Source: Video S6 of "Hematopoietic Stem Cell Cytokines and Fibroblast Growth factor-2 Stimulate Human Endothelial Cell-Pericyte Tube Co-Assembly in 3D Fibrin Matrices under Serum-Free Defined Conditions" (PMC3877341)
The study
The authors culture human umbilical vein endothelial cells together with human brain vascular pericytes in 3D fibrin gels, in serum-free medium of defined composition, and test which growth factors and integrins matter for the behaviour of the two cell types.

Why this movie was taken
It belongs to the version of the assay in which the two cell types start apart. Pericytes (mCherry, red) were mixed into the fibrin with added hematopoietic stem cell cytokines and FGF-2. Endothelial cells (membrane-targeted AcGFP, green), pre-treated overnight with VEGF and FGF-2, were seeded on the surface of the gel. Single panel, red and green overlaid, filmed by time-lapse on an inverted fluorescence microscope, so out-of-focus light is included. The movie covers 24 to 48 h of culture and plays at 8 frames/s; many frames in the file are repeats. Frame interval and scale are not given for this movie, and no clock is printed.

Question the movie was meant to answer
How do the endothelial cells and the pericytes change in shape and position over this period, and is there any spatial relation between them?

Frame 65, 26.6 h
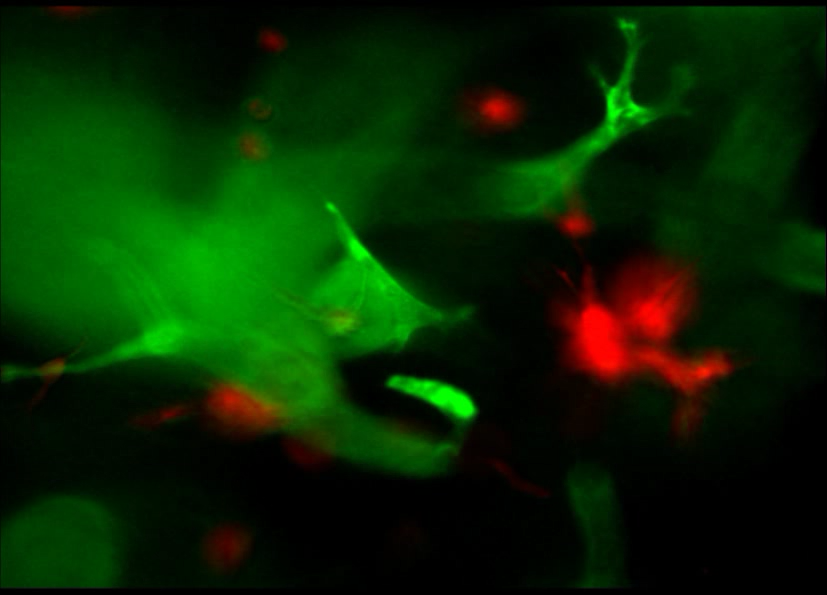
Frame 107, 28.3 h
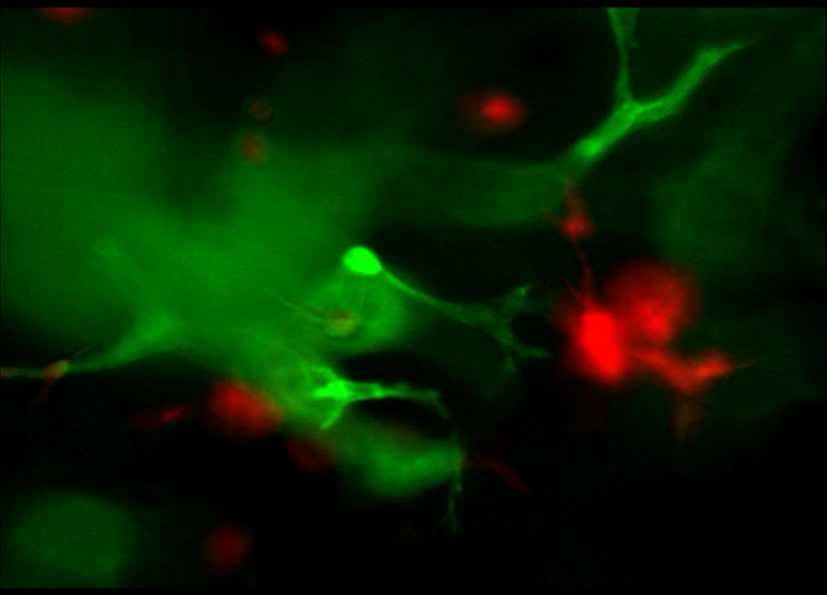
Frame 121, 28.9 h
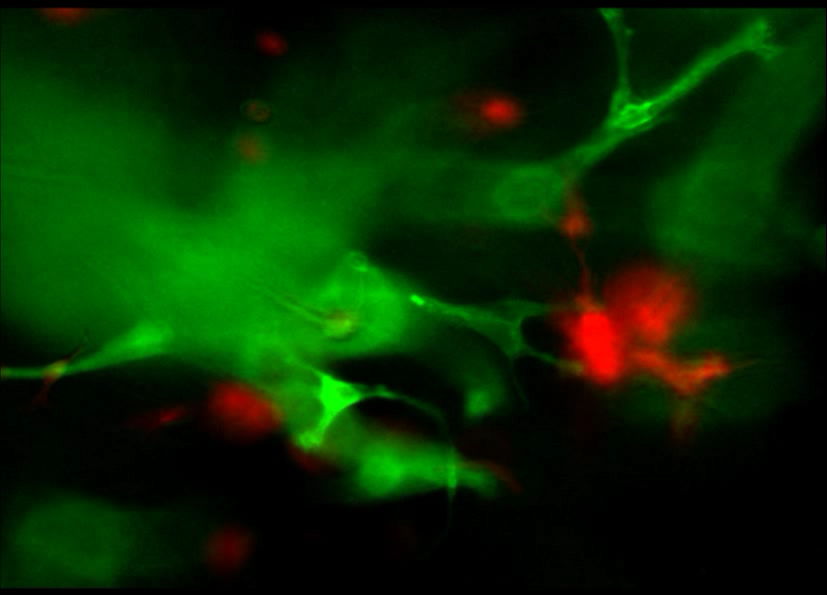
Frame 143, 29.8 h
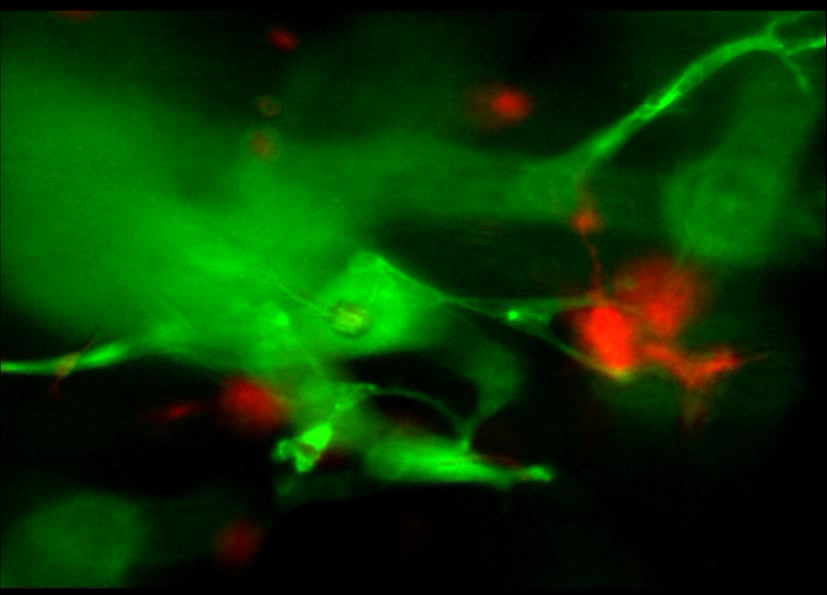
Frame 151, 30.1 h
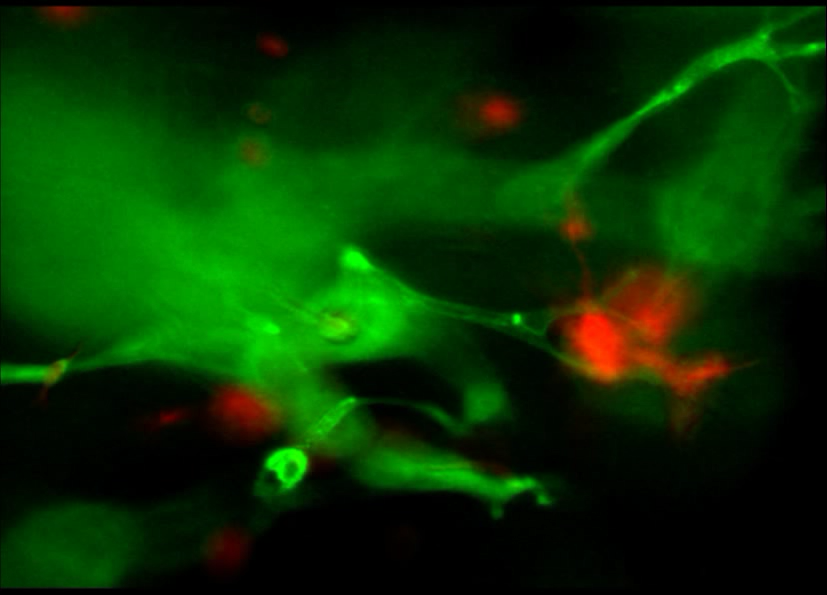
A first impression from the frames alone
The two lasting thin endothelial processes are the two that carry an aligned pericyte. Frames: the lower tube (from about 28.8 h) and the sprout by the spindly pericyte (from about 25.2 h) persist to 48 h. The arc to the bulb, the bridging arm, the clump cell's tether, the Y-shaped join and the upper sprout all snap, empty or leave. The persistent two are also the only ones with a pericyte stretched along them. Known: pericyte coverage is associated with vessel stabilisation. Inference: pericytes may prevent rear release. The sprout, however, had persisted for hours before its pericyte aligned, so pericytes may instead choose processes that are already stable. With two cases, chance is also possible.

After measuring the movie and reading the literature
Pericyte alongside does not guarantee lasting endothelial links
Two long-lived vessel sprouts in this movie do end up with a support cell (pericyte) stretched along them, but one branch with no pericyte also lasts to the end, and in two sister movies a pericyte-lined link withdraws, so these few cases do not show that pericytes hold thin sprouts in place, though a weaker effect is untested.

Tests that would decide cause (ablating the pericyte, a pericyte-free movie, lifetimes over many fields) cannot be run on this material. What follows is counting and order only.

The first reader saw that the two thin endothelial processes that last in this field each have a pericyte stretched along them, and suggested that pericytes may stop rear release. Both do last: the lower tube from 28.6 h, the left sprout from about 26.3 h, each to 48 h. The bridging arm is lost at 38.2 h and the upper sprout detaches repeatedly. But the rule is not exclusive. One arm rising from the lower tube is unbroken from 37.5-38.2 h to the end with no measurable red along it. The tally is 2 of 2 lined and 1 of 6 unlined lasting, which still leans the reader's way but is too few to separate from chance.

Order does not favour protection. The left pericyte, though touching the sprout, lay oblique until about 38 h, then spread along it some 12 h after the sprout arrived. The slender lower pericyte was on the future tube path before the tube came, and a thin red process preceded green on the left. Sprouts following pericytes, which the authors suggest, could create the match.

The sister movies speak against a strong rule. In S5 a horizontal link is lined by a pericyte from 38 h, keeps both colours for about five hours, then loses its endothelium at about 43 h while red remains. Two other S5 branches last about 10 and 13 h before any red rises along them. In S4 a thin link beside a pericyte withdraws over roughly two and a half hours, leaving a red string.

Against my reading: the S5 link was already dimming before the pericyte lined it, partly with the whole image; the S5 survivors all have some pericyte contact by the end; red also fell on parts of the S4 path; and the S4 link was chosen because it was lost.

So in these movies an aligned pericyte is neither necessary nor sufficient for a thin process to last. A partial effect on survival remains possible. TIMP-3 work from this laboratory concerns whole tube networks and is not contradicted. Recruitment and directed sprouting are in the source paper (Figures 9-11). The residue is two live examples of a pericyte left stretched where endothelium withdrew, an idea already described for brain.

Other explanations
1. Pericytes prevent rear release (the reader's inference), about 20% as a real but partial effect. For: S6 counts, 2 of 2 against 1 of 6. Against: 2 lined links lost (S5, S4), unlined processes lasting 10-13 h in S6 and S5. Needed test, not possible here: ablation or pericyte-free movie.

2. Pericytes choose processes already stable, about 35% as a contributor. For: late alignment in S6 (1 of 2) and late lining of 2 upper branches in S5. Against: the S5 horizontal link was lined, then lost; the slender S6 pericyte was there before its tube.

3. Pericytes or their tracks place the sprout, about 40% as a contributor. For: red preceded green on 2 of 2 paths in S6; the authors suggest directional cues. Against: 2 paths, widefield overlap, no comparison with random paths.

4. Focus or bleaching artefact behind the S5 and S4 losses, about 5%. For: S5 brightness does dip around 38 h. Against: the loss at 43 h comes while the background and vertical sprout are steady or brighter; the lower tube in S4 stays at 71-141.

Not exclusive, so they need not sum to 100%.

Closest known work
Nearest: PMC3877341 (source, opened). Same cells and movies; reports recruitment, motility and directed sprouting. Left over: no lifetime by coverage, and no mention found of links lost beside a remaining pericyte.

PMC11560913 (opened, passages): same laboratory, collagen; says knocking down pericyte TIMP-3 gave wide tubes more prone to regression. Same: pericytes and tube stability. Differs: whole cultures and manipulation, not single thin processes.

PMC12321763 (opened, passages): review; retracting endothelium can leave pericytes behind in empty basement-membrane sleeves in brain. Same idea as the red string left in S5 and S4. Differs: brain tissue; basement membrane not tested here.

PMC6770602 (opened, passages): live mouse aortic ring; pericytes come onto sprouts after endothelium. Same order as the left sprout, opposite to the slender lower pericyte.

PMC9441561 (opened, passages): review; cites endothelial tube loss with pericytes remaining after inflammatory signals. Differs: induced.

PMC4401640 (not opened, abstract only): vessel regression by endothelial migration.

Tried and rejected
First boxes for the left pericyte and left edge were misplaced; discarded, redone in a check. The first S5 box cut off the link as it drifted; redone in a check and again hourly in a check. Early runs at the right-arm position and in the empty-control box at x=560 in a check come from blurred tubes or passing cells, so the simple threshold gives false positives there; only the final unbroken run, also plain by eye, is used. Faint red outlines beside green edges are bleed or compression. Defocus for the S5 loss rejected. My first report called the vertical S5 sprout a clean contrast; it is partly lined, so that is narrowed. S6 counts do not reach significance either way. S2 and S3 too crowded.

